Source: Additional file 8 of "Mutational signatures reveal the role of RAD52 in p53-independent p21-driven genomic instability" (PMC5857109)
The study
The authors use human cells lacking p53 function in which p21 (WAF1/Cip1) can be switched on with doxycycline (Tet-ON), and ask how long-lasting p21 expression affects the way cells handle DNA damage. Part of the work uses a laser to damage DNA inside living nuclei and follows fluorescently tagged repair proteins.

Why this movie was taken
It is the p21-induced condition for Saos2 cancer cells (96 h of induction); a companion movie shows non-induced cells. The cells were transfected with YFP-Rad52, so brightness, shown in grey in a single panel, reports where the repair protein Rad52 is. A pulsed 355 nm laser was aimed along an 8 µm line within the nucleus. The exact moment and position of the laser are not marked in the two frames seen. The printed clock runs from 0 to 771 s over 258 frames, about 3 s apart. A scale bar is drawn, but its length is not given.

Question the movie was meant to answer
Does the distribution of Rad52 in the cell change after laser damage when p21 is on, and if so where, when and for how long?

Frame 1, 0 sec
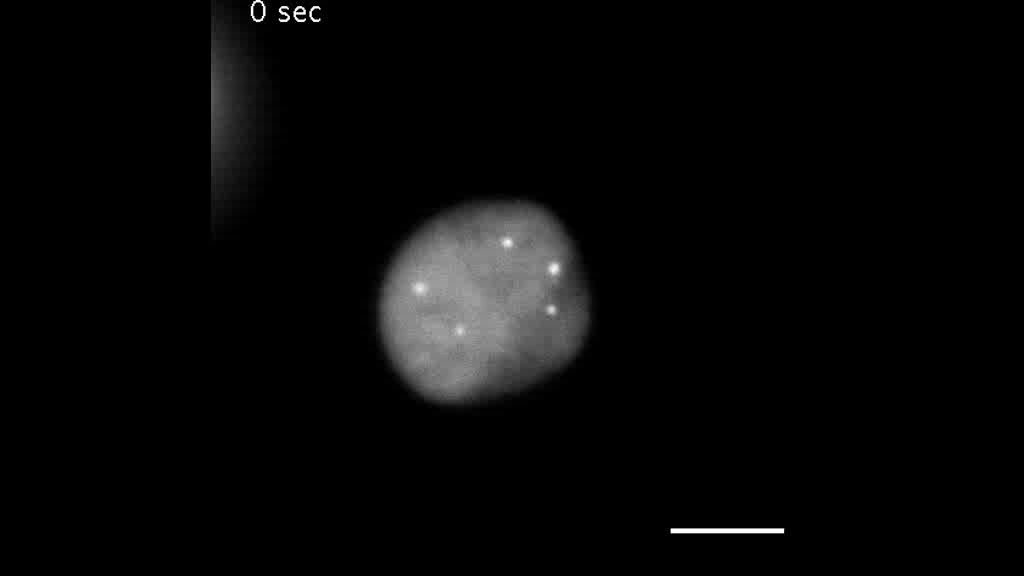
The cell holds nearly all its visible YFP-Rad52 in the nucleus, most of it as a diffuse pool and a little in five compact foci; the cytoplasm is too dark to see. Rad52 forms rings that bind single-stranded DNA. From other work, once broken ends are resected and coated with RPA, Rad52 gathers there and anneals complementary strands, serving single-strand annealing and break-induced replication, and backing up BRCA2 in Rad51-dependent repair.

The foci at time zero probably mark damage the cell already carries. In p53-deficient cells, sustained p21 has been linked to deregulated replication licensing, re-replication and replication stress, which would supply such lesions. One frame cannot prove this, because foci can also arise spontaneously in cancer cells or from overexpressed Rad52. The dimmer sector near one nuclear edge may be a thinner part of the nucleus or a region that holds less Rad52, such as a nucleolus.

The laser will test whether the diffuse pool can be drawn to fresh breaks. No line of Rad52 crosses the nucleus yet, so this is the baseline: either the laser has not fired, or recruitment has not begun. A response should appear as enrichment along an 8 µm track, distinct from these scattered foci.

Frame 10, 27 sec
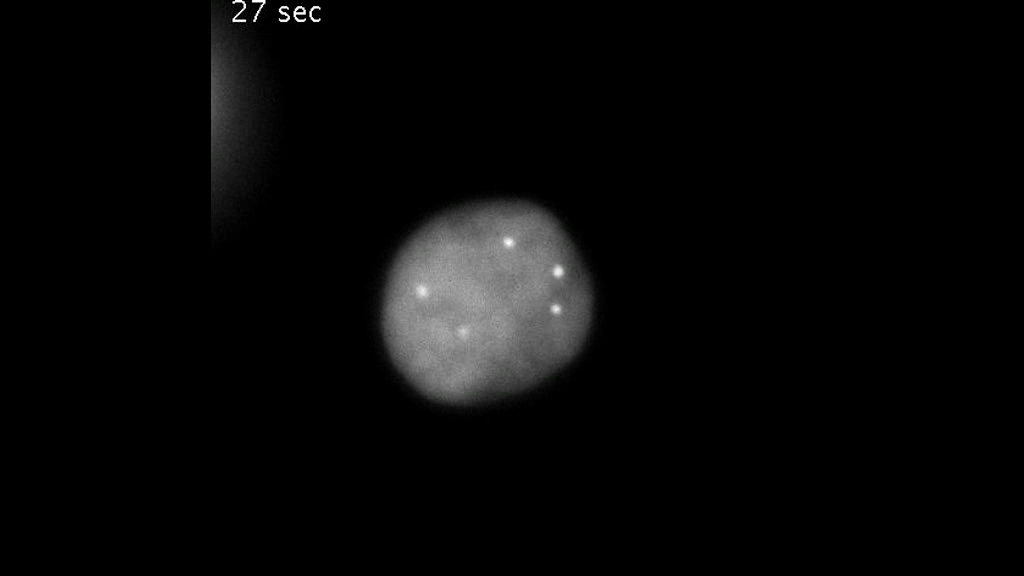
The cell has not yet drawn visible Rad52 to a laser track: after 27 s, no line of enrichment crosses the nucleus. If the laser has already fired, this early absence would not mean failed repair. In other work, Rad52 loading generally follows end resection and RPA coating, which take minutes, whereas faster sensors of breaks can arrive within seconds.

The same five foci persist at steady brightness, with no new ones, and mostly shift together as the nucleus drifts slightly. They are therefore assemblies that outlast this interval, probably held at chromatin lesions, although individual Rad52 molecules could still exchange with the diffuse pool unseen.

The dimmer sector near the nuclear edge stays as dim, and in the same place, relative to the rest of the nucleus. It is therefore a lasting feature, such as a thinner part of the nucleus or a Rad52-poor domain, and not a bleached patch that mobile Rad52 is refilling.

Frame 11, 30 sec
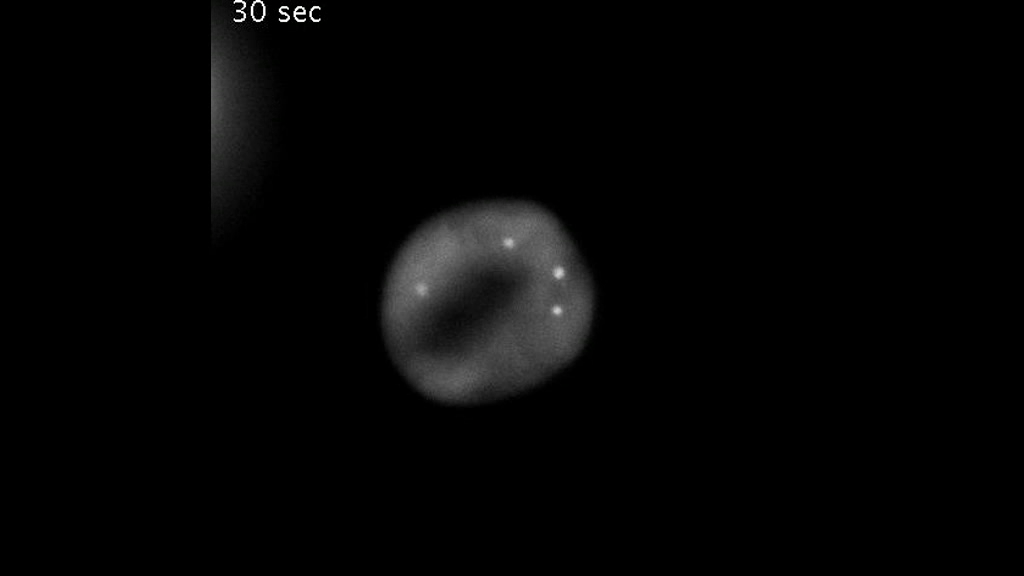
The laser has struck the nucleus between 27 and 30 s, leaving a broad dark band across it where the 355 nm pulses have most likely bleached YFP along the track. This is loss of fluorescence and does not show that Rad52 has left; expulsion of Rad52 this fast is unlikely. The DNA there has presumably been broken, but Rad52 does not report that yet.

The faintest focus lay in the path and is no longer visible, probably bleached rather than disassembled. The other four hold their positions, the two nearest the band dimming most. The diffuse pool also dims throughout the nucleus while the neighbouring cell does not, consistent with mobile Rad52 passing through the beam during exposure, or with stray laser light.

The frames up to 27 s were therefore pre-damage, and their lack of a track says nothing about recruitment. Unbleached Rad52 should now diffuse in; only enrichment above the surrounding nucleoplasm would show binding.

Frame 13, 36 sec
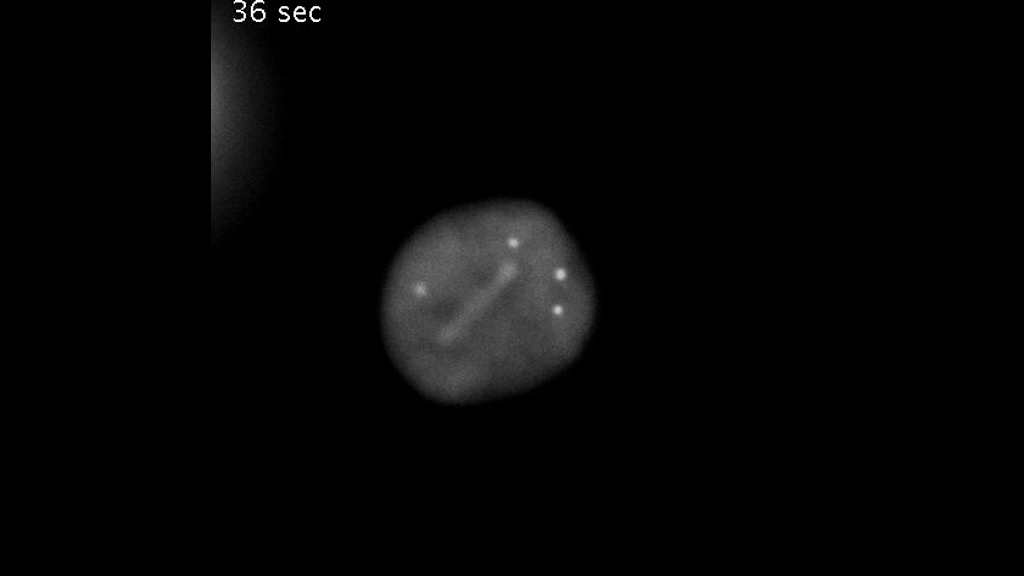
The cell is now concentrating Rad52 on the damaged chromatin. Unbleached Rad52 largely refilled the dark band by 33 s, so most of the pool is mobile; the rest of the nucleus dimmed slightly as bleached and unbleached molecules mixed. A faint, thin line already runs along the middle of the still-dim band at 33 s, and by 36 s it stands clearly above the adjacent nucleoplasm. Diffusion alone would leave the middle of the band darkest, so Rad52 is being retained there, most strongly at the track's ends, perhaps because the beam deposited more damage where it started and stopped.

Binding is therefore visible within 3 to 6 s of the laser, much sooner than the minutes expected if loading had to wait for extensive resection. Rad52 may be using PARP-dependent signals, DNA:RNA hybrids, which help bring RAD52 to oxidative damage in transcribed DNA (PMC6175878), or short single-stranded stretches made directly by the laser; the movie cannot tell which.

The four surviving foci persist without obvious loss, so the diffuse pool is the likely source. Whether p21 matters requires the non-induced movie.

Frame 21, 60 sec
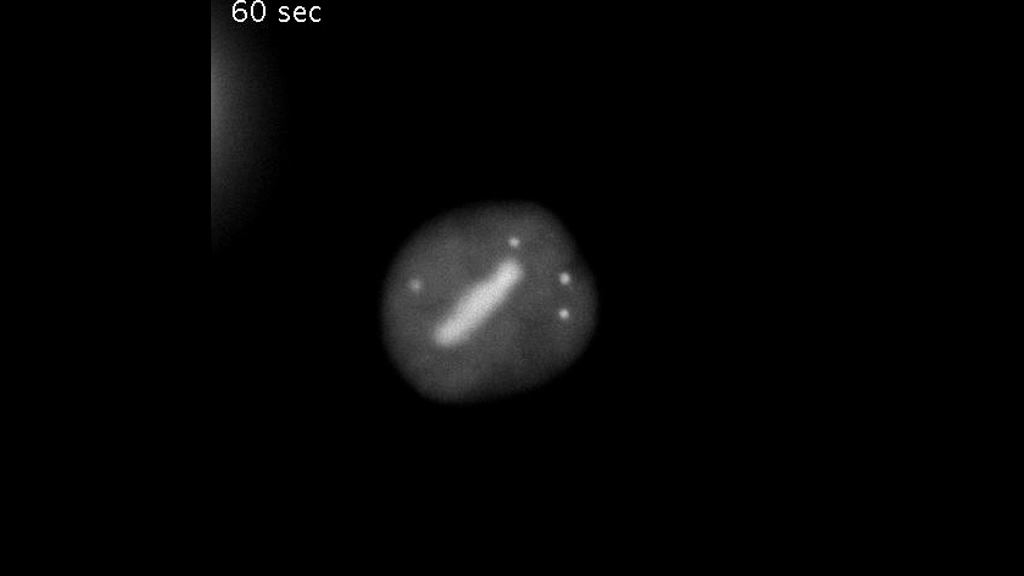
The cell is rapidly loading Rad52 onto the damaged chromatin, making the track by 60 s the largest Rad52 assembly in the nucleus. It brightens throughout the interval, though more slowly toward the end. The nucleoplasm meanwhile loses roughly a fifth of its signal while the nucleus as a whole loses none, so the diffuse pool is the supply. The four foci keep nearly all their own Rad52: they look dimmer mainly because the nucleoplasm around them is draining.

The middle of the track has caught up with its ends, so their early lead did not reflect a lasting difference in binding.

The damaged chromatin is also probably expanding. The track nearly doubles in width, and foci on its two flanks move about 8% farther apart, roughly perpendicular to it, while the focus beyond its tip barely moves; whole-nucleus drift cannot explain opposite movements. In other cells, PARP1 activity loosens laser-damaged chromatin within seconds to minutes (PMC12913851), which could expose more Rad52 binding sites. Rad52 spreading to flanking chromatin could add to the width.

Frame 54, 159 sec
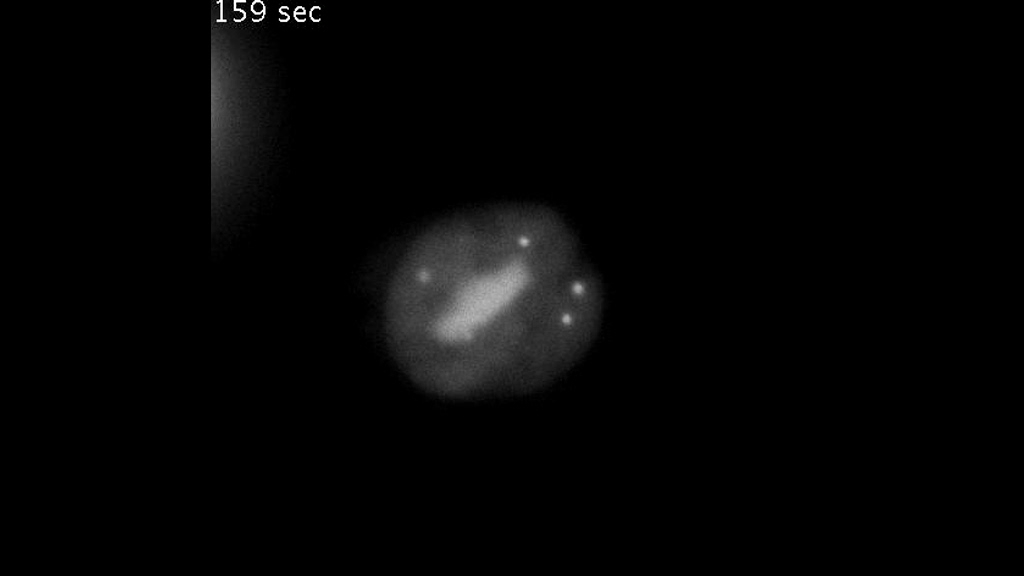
The cell has passed its peak of Rad52 accumulation. The track is brightest from roughly 78 to 93 s, about a minute after the laser, while the total Rad52 on it holds level until about 120 s because the band is still widening. Early dimming is therefore mostly spreading; after that Rad52 truly leaves, and by 159 s about a quarter of the track's total is gone, though it stays more than twice as bright as the nucleoplasm. The foci hold their brightness better, which argues against imaging bleaching as the main cause. The nucleoplasm does not visibly brighten in return, so net release to the diffuse pool is unproven.

Widening while the signal falls strengthens the case for chromatin decompaction, although Rad52 spreading along flanking chromatin is also possible. The foci and track now mostly turn together with the nucleus, by several degrees.

From about two minutes a small bump stands out on the track's edge, near where the faint fifth focus was bleached, and it is a distinct focus by 159 s. It is probably that focus, reloaded with unbleached Rad52 and displaced outward by the widening track, though a new assembly is possible.

The nuclear edge indents near the paired foci, and a faint haze appears outside the opposite edge, perhaps from nuclear deformation, out-of-focus signal or slight leakage.

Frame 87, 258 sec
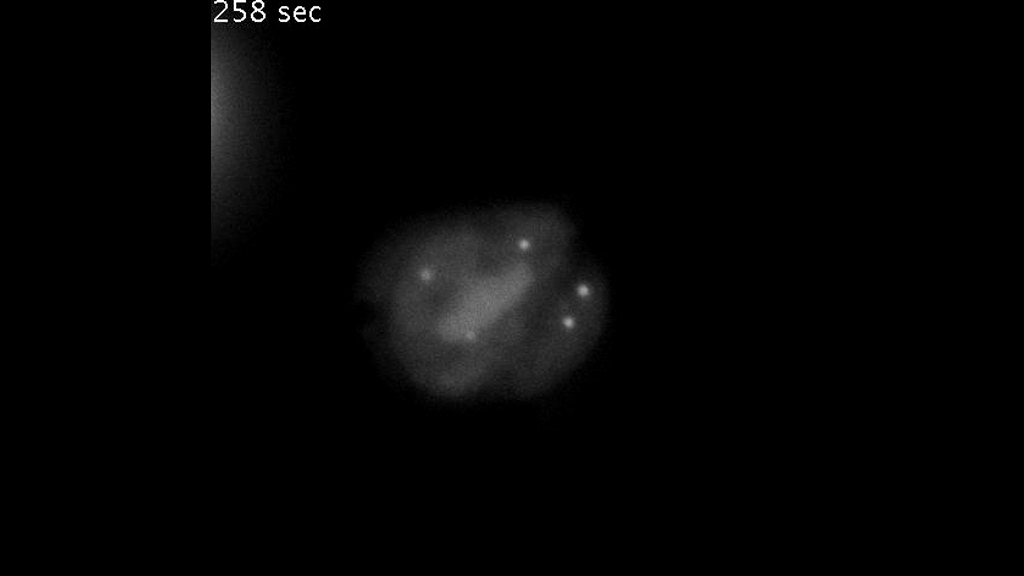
The cell is now releasing Rad52 from the laser-damaged chromatin. The track dims smoothly, losing nearly half its total Rad52 in this interval, and by 258 s it is less than twice as bright as the nucleoplasm. It widens little further, so spreading explains less of the loss than before. The nucleoplasm falls by only about a sixth, and the four foci and the neighbouring cell largely hold their brightness, arguing against imaging bleaching as the main cause. The track's Rad52 is therefore probably a transient early-response pool, perhaps lost as PARP signalling or RNA-containing structures are removed, while the foci turn over differently. Fading does not show that breaks are repaired.

The small focus at the track's edge becomes easier to see as the track fades around it, without brightening itself.

The nucleus is also deforming: the notch beside the paired foci deepens, and a second forms on the lower margin. The haze beyond the opposite edge grows into a ragged lobe, perhaps nuclear bulging or leaked Rad52. Leakage would help explain why the nucleoplasm does not brighten, but laser injury is possible too.

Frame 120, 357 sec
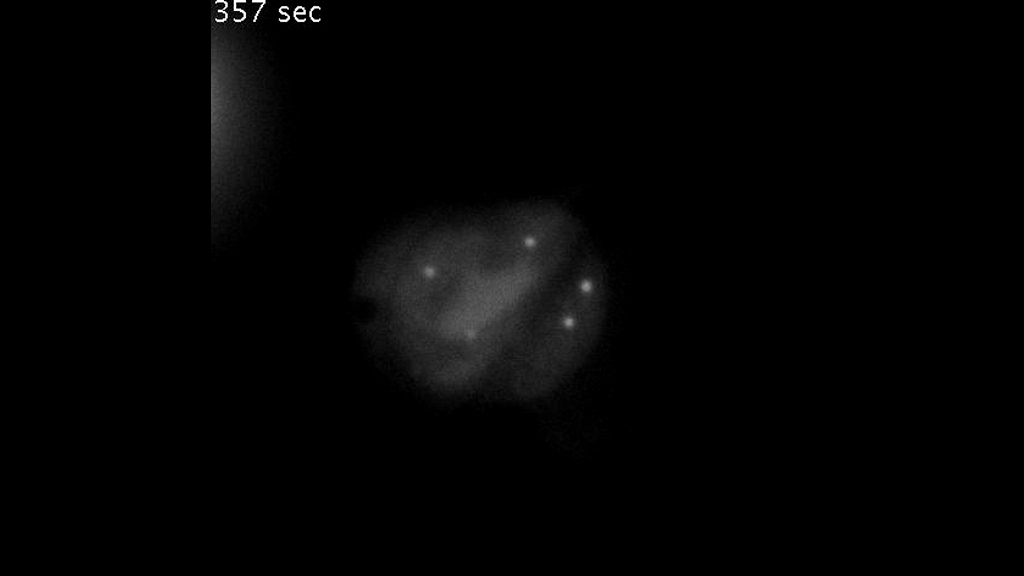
The cell's rapid release of Rad52 from the damaged chromatin is ending. Net loss from the track slows sharply after about 300 s, and over the whole interval the track and the nucleoplasm each lose about a fifth of their brightness, leaving the track roughly 1.7 times as bright as its surroundings. Rad52 still on the track may now be exchanging with a diffuse pool that is itself shrinking. The four older foci stay compact and lose under a tenth, so this is not general disassembly or simple bleaching. The small focus at the track's edge persists without growth; nothing yet shows the broad early response maturing into many repair foci.

The nucleus is deforming further. A dark furrow deepens between the track and the paired foci, and the two notches now look like the ends of this one furrow. It is probably a nuclear fold, although Rad52-poor chromatin could look similar.

Faint signal now also appears below the nucleus, while the haze on the opposite side surrounds a round void that could be a vacuole. This favours Rad52 leaking into the cytoplasm over simple nuclear bulging, perhaps through a damaged envelope. Cell contraction thickening weakly labelled cytoplasm could look the same, so the cell's health is a caveat to reading the fade as normal repair.

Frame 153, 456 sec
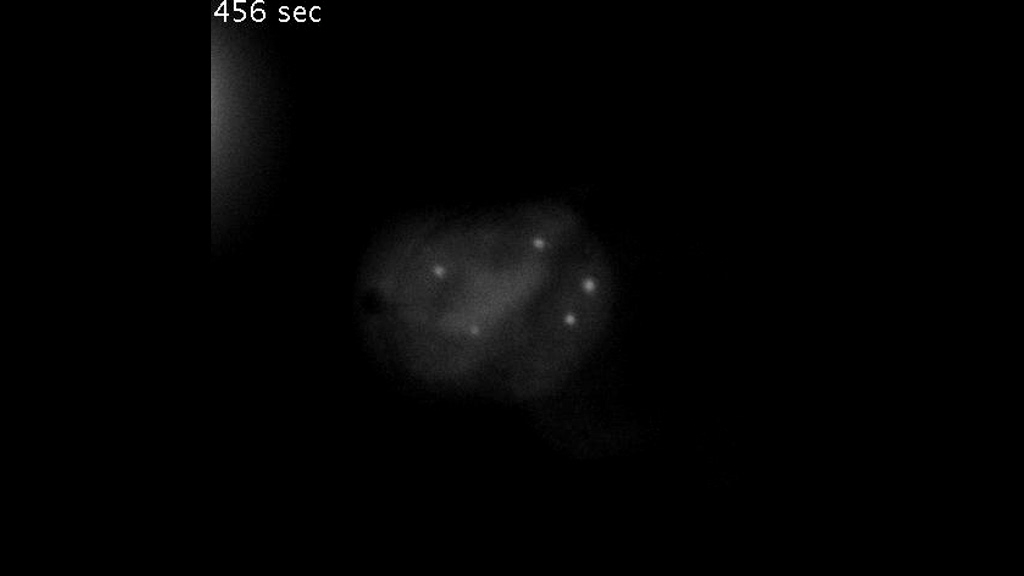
The nucleus is losing Rad52 as a whole, not only from the damaged chromatin. The track and the nucleoplasm keep fading in step, each by about a fifth, so the track's enrichment over its surroundings does not change; shrinkage of the pool that resupplies it can account for most of this fade. The neighbouring cell stays bright, which argues against imaging bleaching as the main cause. Meanwhile the faint signal below the nucleus spreads outward as a tapering skirt, and on the opposite side it now surrounds the round void more evenly, where the nuclear border is becoming hard to tell from the lobe. Both fit soluble Rad52 leaking into the cytoplasm, though a cell shape or focus change could contribute.

Some Rad52 is still retained, because the track stays above the nucleoplasm more than seven minutes after the laser. The four older foci and the small one at the track's edge persist, losing about a tenth, so their Rad52 is held more firmly or replaced efficiently. No new foci form along the track. The furrow softens, which favours a changing nuclear fold over a fixed Rad52-poor chromatin domain.

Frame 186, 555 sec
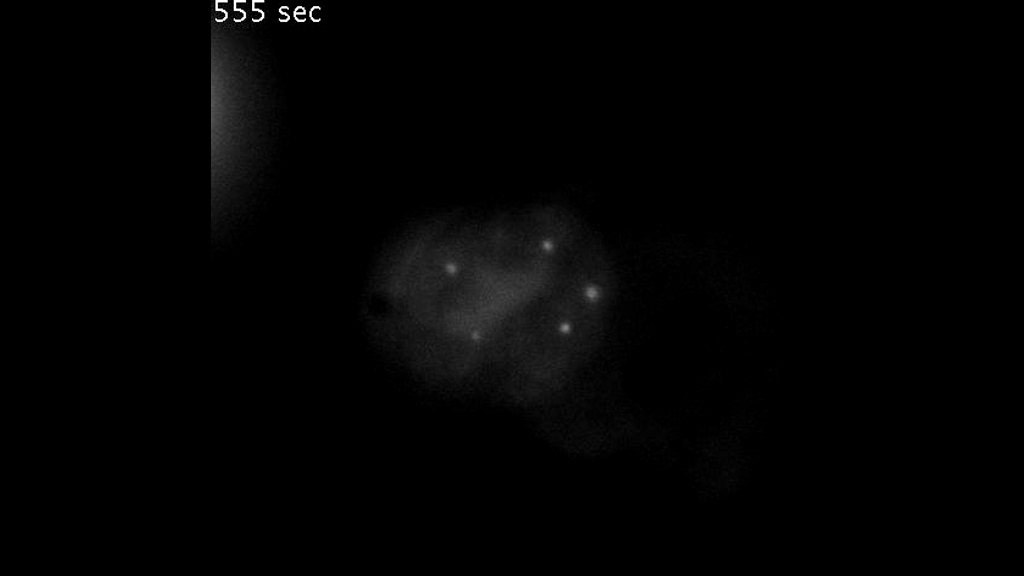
The cell is probably still losing soluble Rad52 from its nucleus, while more of its cytoplasm becomes bright enough to see. The faint skirt below the nucleus extends, a separate patch near the cell's far tip appears from about 470 to 480 s and strengthens, and a very weak arc beyond the paired foci follows by about 510 s, bordering a large dark region. The distant patch shows before the cytoplasm right beside the nucleus, so this is not a front of Rad52 moving outward; a soluble protein would probably cross a cell within seconds to a minute. More likely the whole cytoplasm gains signal together and its thickest parts become visible first. The dark region could be very thin cytoplasm or a large vacuole. A damaged nuclear envelope is one likely route, but the movie does not show a rupture.

The cell is also changing shape: the lobe on the opposite side draws in toward the nucleus and its round void moves with it.

The track and nucleoplasm keep dimming slowly, so the remaining enrichment is weak but still present almost nine minutes after the laser. The neighbouring cell also dims by about a tenth, so some bleaching is likely here.

All five foci persist and lose little of their own Rad52; they look fainter mainly because the nucleoplasm beneath them fades. No new foci mark the track.

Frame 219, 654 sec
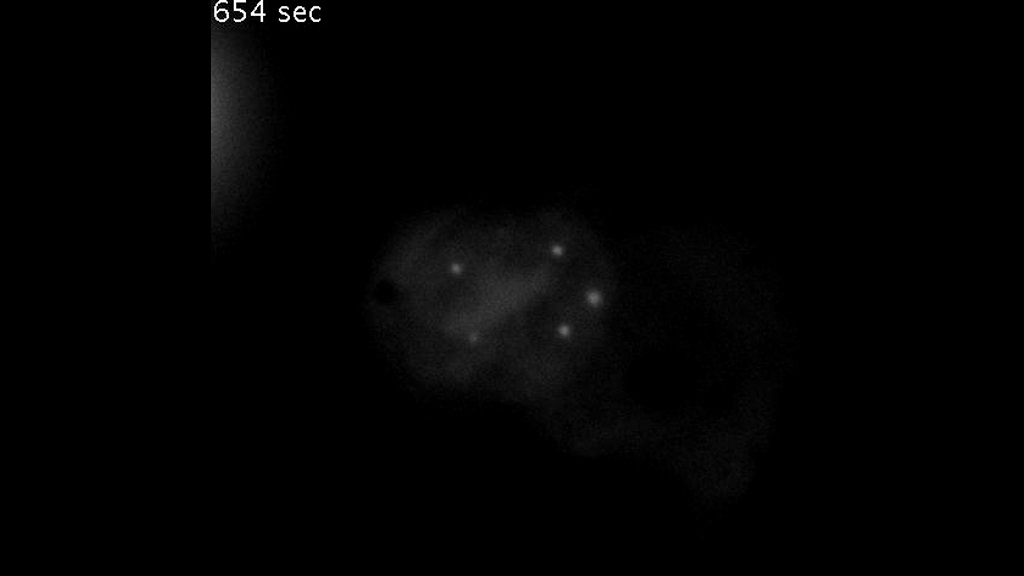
The cell's cytoplasm keeps gaining faint Rad52 signal, most likely from the nucleus; its visible total roughly triples in this interval. The arc beyond the paired foci has broadened into a weak haze over much of the formerly dark region, leaving a smaller dark core, and the patch beyond the skirt now joins it in outlining a cell body. Most of that region was therefore probably cytoplasm with too little Rad52 to see, while the core could be a vacuole or very thin cytoplasm. Gradual filling fits slow leakage, though changes in cell thickness could contribute.

The damaged chromatin still retains weak Rad52 more than ten minutes after the laser, at nearly twice the brightness of its surroundings. The track's broad middle shoulder fades first, leaving a narrower band, perhaps because flanking chromatin releases Rad52 or recompacts; simple fading below detection could look the same.

All five foci persist with only slight losses, the small one at the track's edge remaining the faintest, while the nucleoplasm loses about a fifth. Rad52 in the foci is thus held more firmly than the diffuse pool. No new foci form along the track.

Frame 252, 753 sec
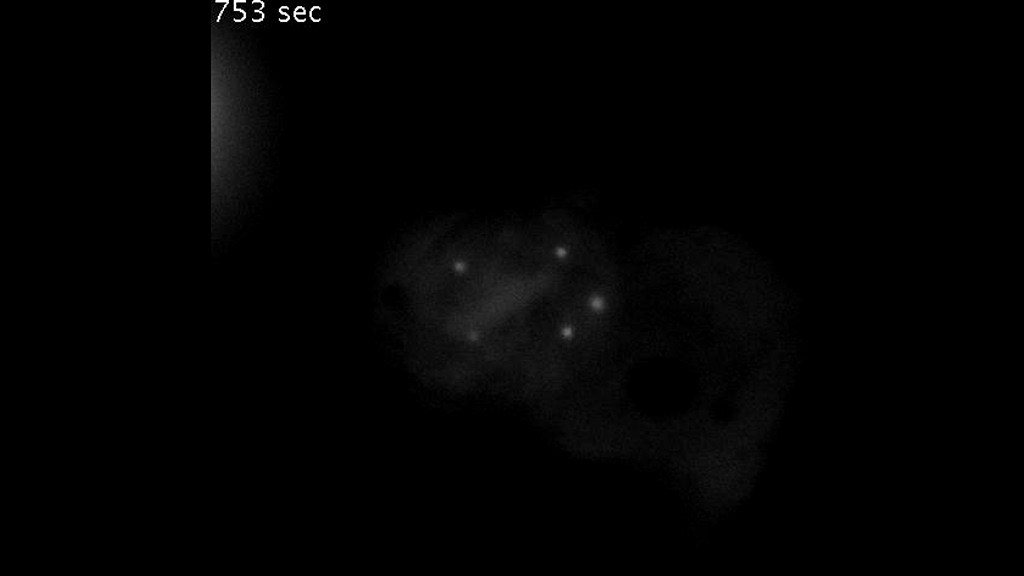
The nucleus is still losing its diffuse Rad52, and the gradient between nucleus and cytoplasm is running down. The nucleoplasm dims by about a fifth while the visible signal in the cytoplasm beside the paired foci about doubles, forming a nearly continuous cell body; the neighbouring cell changes little. Opposite changes within one cell favour redistribution over bleaching, probably leakage or impaired nuclear retention, though changing cell thickness could contribute.

The dark core now has a sharp, round border, with a smaller void beside it. This favours vacuoles that exclude Rad52 over very thin cytoplasm, and fits a stressed cell. On the opposite side the lobe keeps drawing in toward the nucleus.

The damaged chromatin still holds a weak band of Rad52 about 12 minutes after the laser. The band fades no faster than the nucleoplasm and stays about twice as bright, so a small retained fraction probably exchanges with a shrinking pool. All five foci persist, including the small one, and none form along the track. Rad52's response is therefore rapid and mostly transient, with a weak tail; its decline cannot be equated with completed repair, or attributed to p21 from this cell alone.

